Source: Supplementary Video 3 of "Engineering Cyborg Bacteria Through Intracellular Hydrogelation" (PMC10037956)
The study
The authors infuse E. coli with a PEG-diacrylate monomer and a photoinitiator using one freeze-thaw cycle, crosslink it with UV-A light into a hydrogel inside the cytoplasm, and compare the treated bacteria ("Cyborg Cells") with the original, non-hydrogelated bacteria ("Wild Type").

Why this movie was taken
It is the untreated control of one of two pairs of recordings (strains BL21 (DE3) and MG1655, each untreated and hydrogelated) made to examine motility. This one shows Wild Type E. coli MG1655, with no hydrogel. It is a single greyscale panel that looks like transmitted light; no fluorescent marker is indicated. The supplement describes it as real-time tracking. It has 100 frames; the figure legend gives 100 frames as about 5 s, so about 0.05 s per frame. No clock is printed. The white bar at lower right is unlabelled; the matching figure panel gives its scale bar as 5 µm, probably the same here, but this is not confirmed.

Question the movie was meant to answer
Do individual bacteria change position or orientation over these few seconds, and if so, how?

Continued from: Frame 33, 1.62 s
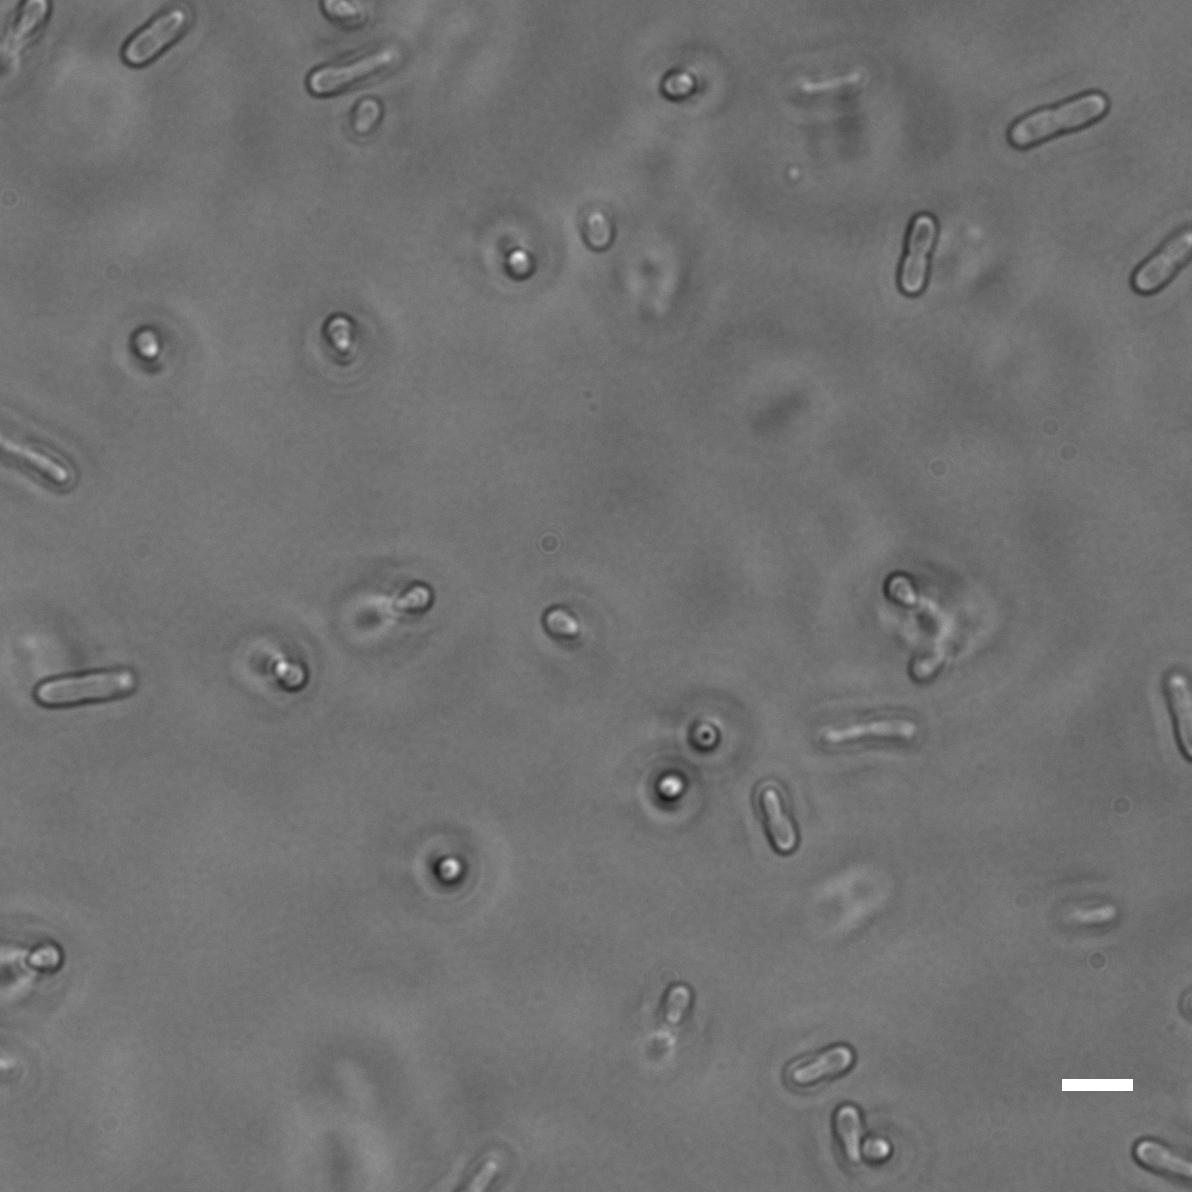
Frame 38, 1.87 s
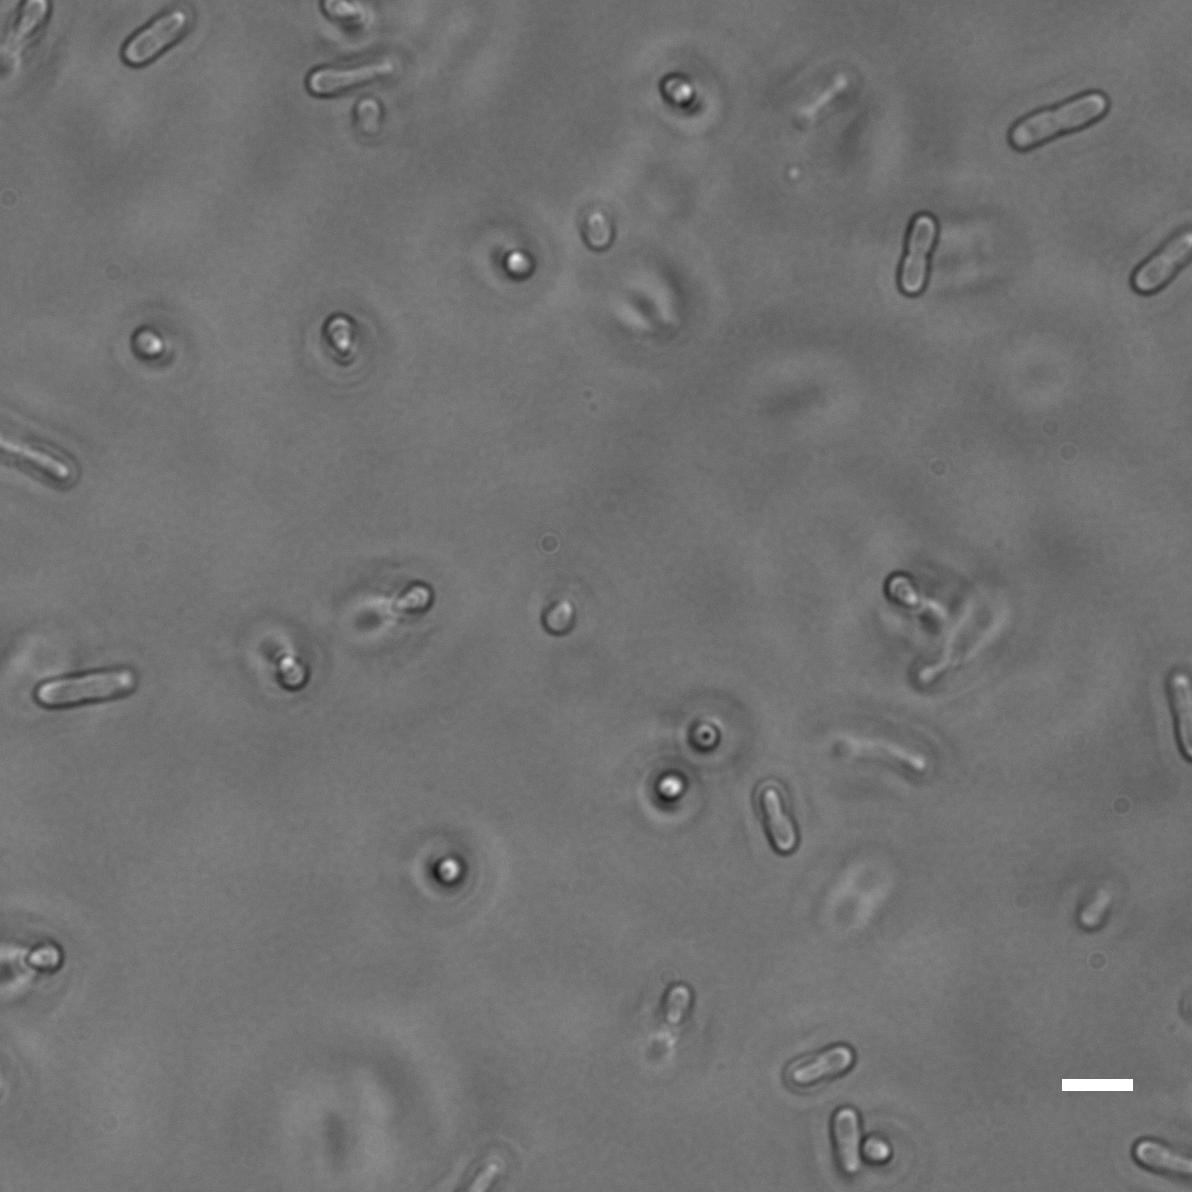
The loose cells reorient quickly without running, at rates that Brownian rotation of such short rods can supply. The one near the top stays nearly level until about 1.72 s, then turns some 35° by 1.87 s with little change in its centre; about 15° would be typical in that time, so this is an unusually large but not impossible thermal swing. The long rod beside the end-on pair swings by about 15–20°, mostly after 1.67 s, and its visible centre shifts about half a micrometre. Both rods also lose focus, so tilt may exaggerate the motion.

Attached cells behave differently. The short mid-field cell sweeps roughly another quarter turn about its base, a modest movement in three dimensions because it stands steeply. In the close-up, the lower cell tips until its body becomes visible while one pole stays nearly in place. Near the bottom, the rod beside the end-on cell levels into focus from its sharp pole. Most flat rods hold still, but one at upper left pivots slightly about one end, suggesting attachment mainly at that pole.

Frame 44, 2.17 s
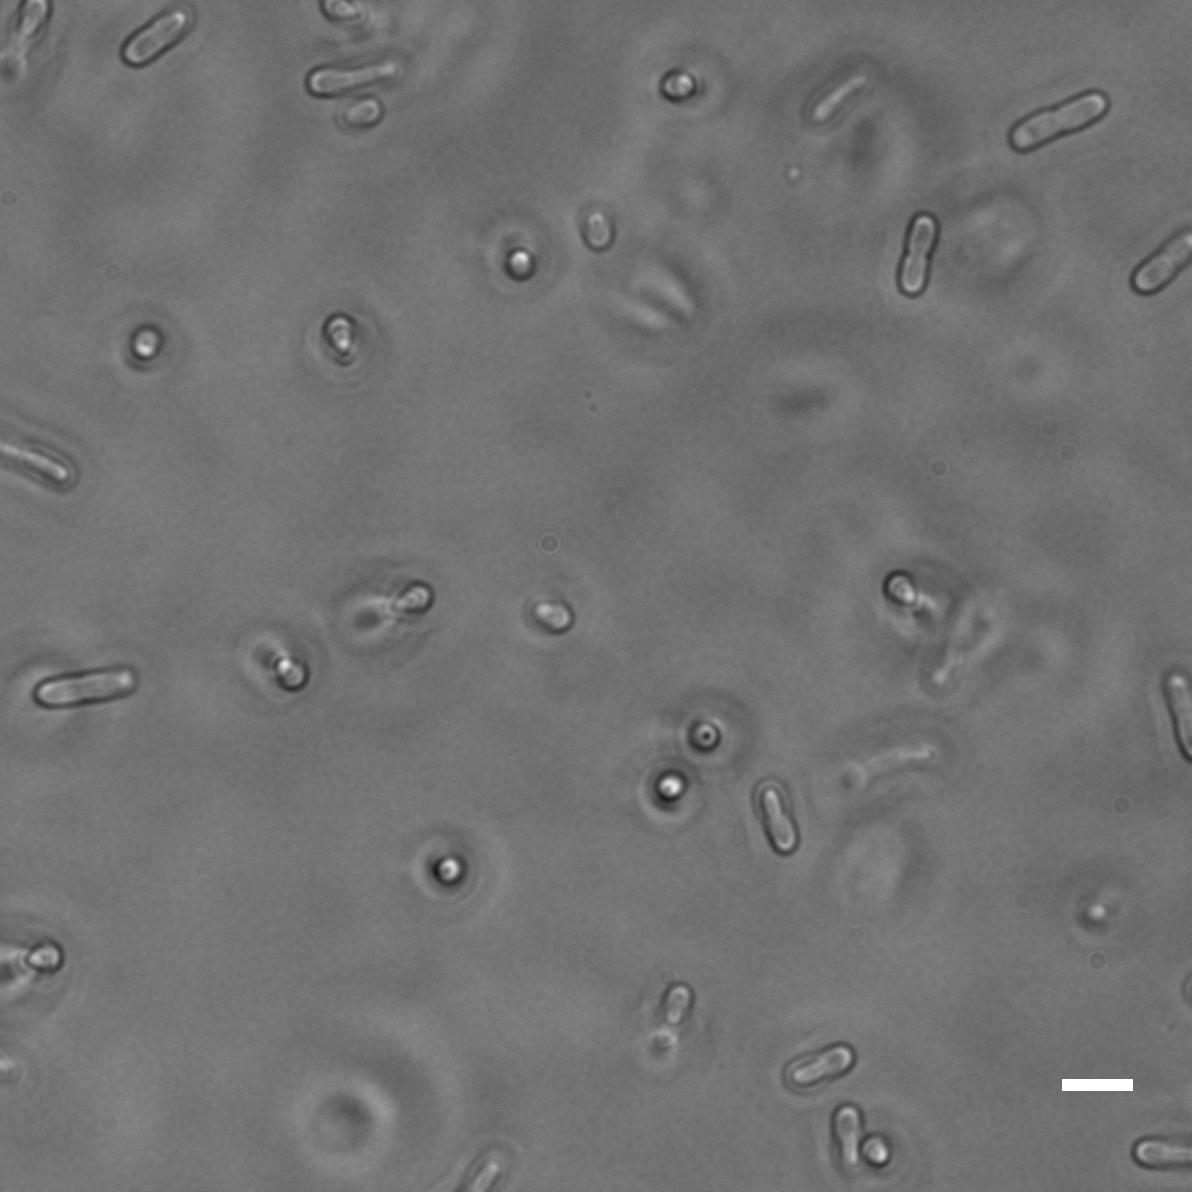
The long rod beside the end-on pair makes its largest turn so far without swimming. It swings about 35°, mostly between 1.92 and 2.12 s, then holds its new heading, while its centre shifts little. Brownian rotation of a rod about 3 µm long would typically give 10–15° in that time, so this is a large swing. Its uneven blur means that tilt contributes, and its swings so far reverse within a limited sector instead of accumulating, as thermal rocking would. Poorly bundled flagella could turn it without useful thrust, but the swing does not require them.

Other cells mostly tip in depth: the rod near the top dims around 2.02 s, then levels back into focus close to its earlier heading, and the short lower-right cell shrinks to an end-on spot. The mid-field cell leans over in a new direction around its nearly fixed pole, and the rod at the lower-right edge turns about 15–20° around its own, consistent with flexible polar attachment. Flat rods stay still, and no in-focus cell runs.

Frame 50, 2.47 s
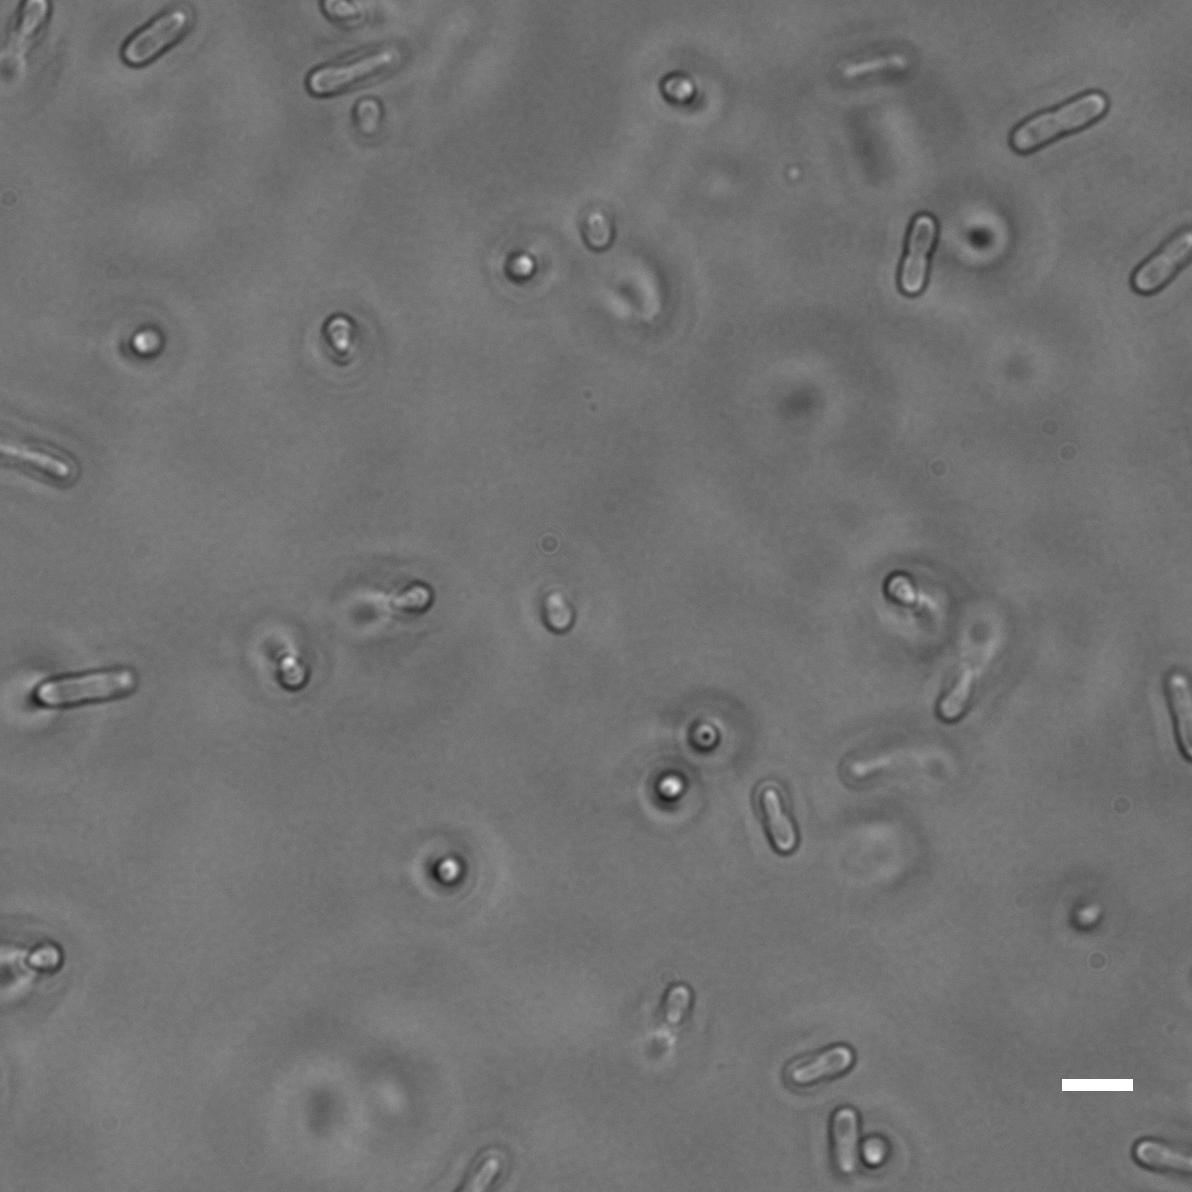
The rod near the top makes its largest displacement so far, but one that diffusion can produce. Its visible centre shifts by about 1.1 µm, at first roughly along its long axis, and it then turns about 30° toward level, mostly after 2.32 s. Diffusion would typically carry such a cell about 0.6 µm in this time, and more easily along its axis than across it. At roughly 4 µm/s over less than half a body length, this is not a run.

Another rod appears to settle toward the glass. The tilted cell just below the close-up's lower cell brings its lower pole into sharp focus by about 2.27 s, shifting it 0.8 µm, and that pole then stays nearly in place while the other end remains blurred.

The long rod beside the end-on pair mainly rocks in depth, its sharper end switching sides while it turns some 15–20°. Right of the constricted cell, a blurred cell becomes a compact dark spot, as if tipping toward end-on or shifting in depth. The upper-left rod swings about 15° around one pole, and the short mid-field cell redirects about its base, both consistent with polar attachment.

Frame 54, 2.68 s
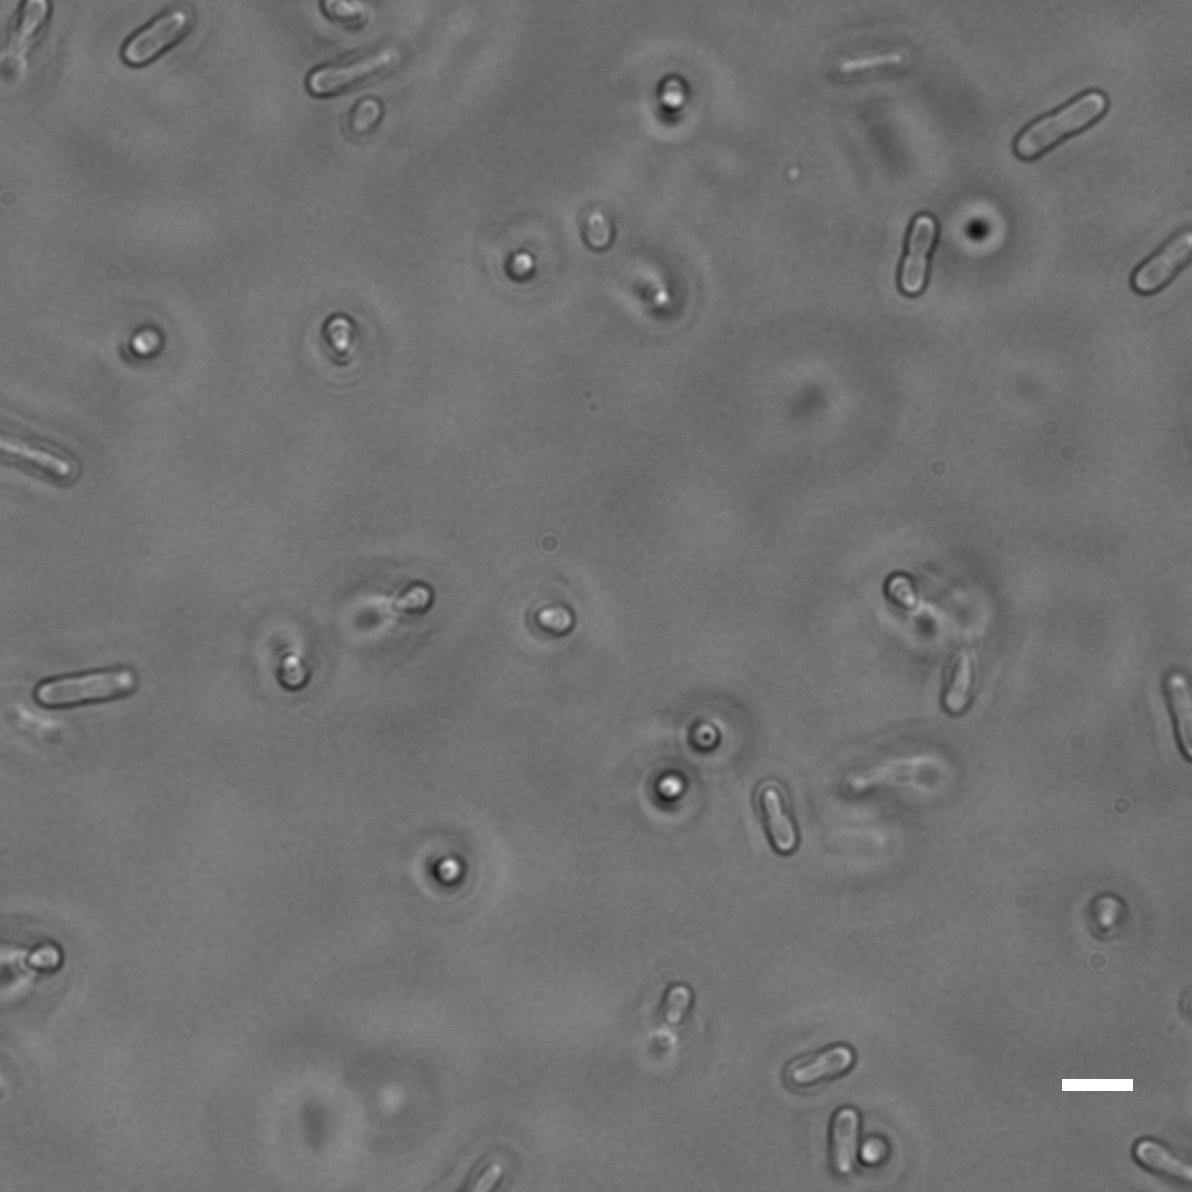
The rod near the top stays within about half a micrometre of its place, as a diffusing cell would after a chance displacement. It tilts roughly 20° by 2.58 s, then snaps back nearly level by 2.63 s. Brownian rotation typically gives such a rod 8–10° in 0.05 s, so this swing and its immediate reversal lie in the tail of thermal motion, with changing tilt in depth possibly enlarging them.

The small lower-right cell shifts by about half a micrometre, mostly before 2.58 s, while opening from a compact spot into a short upright body, so tipping could account for much of its shift.

Among attached cells, the mid-field cell sweeps roughly 60–70° about its base, and the waisted rod at upper right pivots about 8° around its far pole, mostly after 2.58 s. That strengthens the case for partial, mainly polar attachment. The other flat rods mostly hold still, and no in-focus cell runs.

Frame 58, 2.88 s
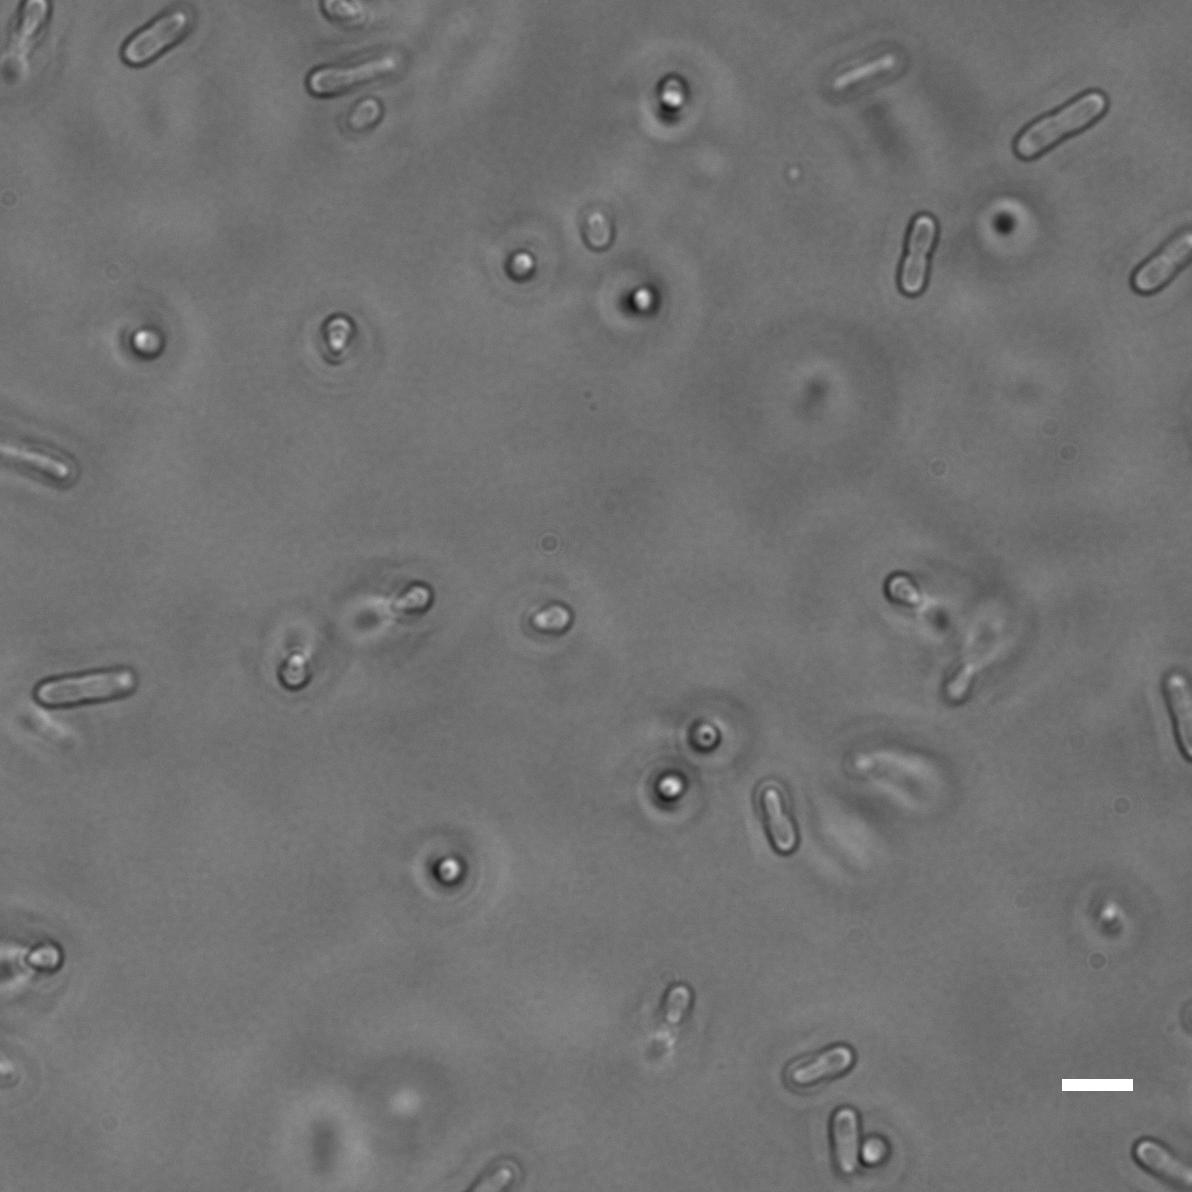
A blurred cell right of the constricted upright rod drifts about 0.7 µm away from that rod, in the same general direction throughout. Diffusion would typically carry a cell of this size about half a micrometre in the same time, so this is ordinary Brownian drift and gives no sign of propulsion. The cell looks compact at both ends of the move, so it stays nearly end-on while it drifts.

The rod near the top again rocks in place: it dips slightly one way by 2.78 s, then swings back some 30° by 2.88 s. That reversal fits independent thermal kicks and changing tilt better than steady drive. The long rod beside the end-on pair turns about 25–30°, but it is heavily defocused. The blurred cell left of the constricted rod tips to nearly end-on, and the small lower-right cell shrinks to a dim spot. The flat rods, including the waisted one, stay still.

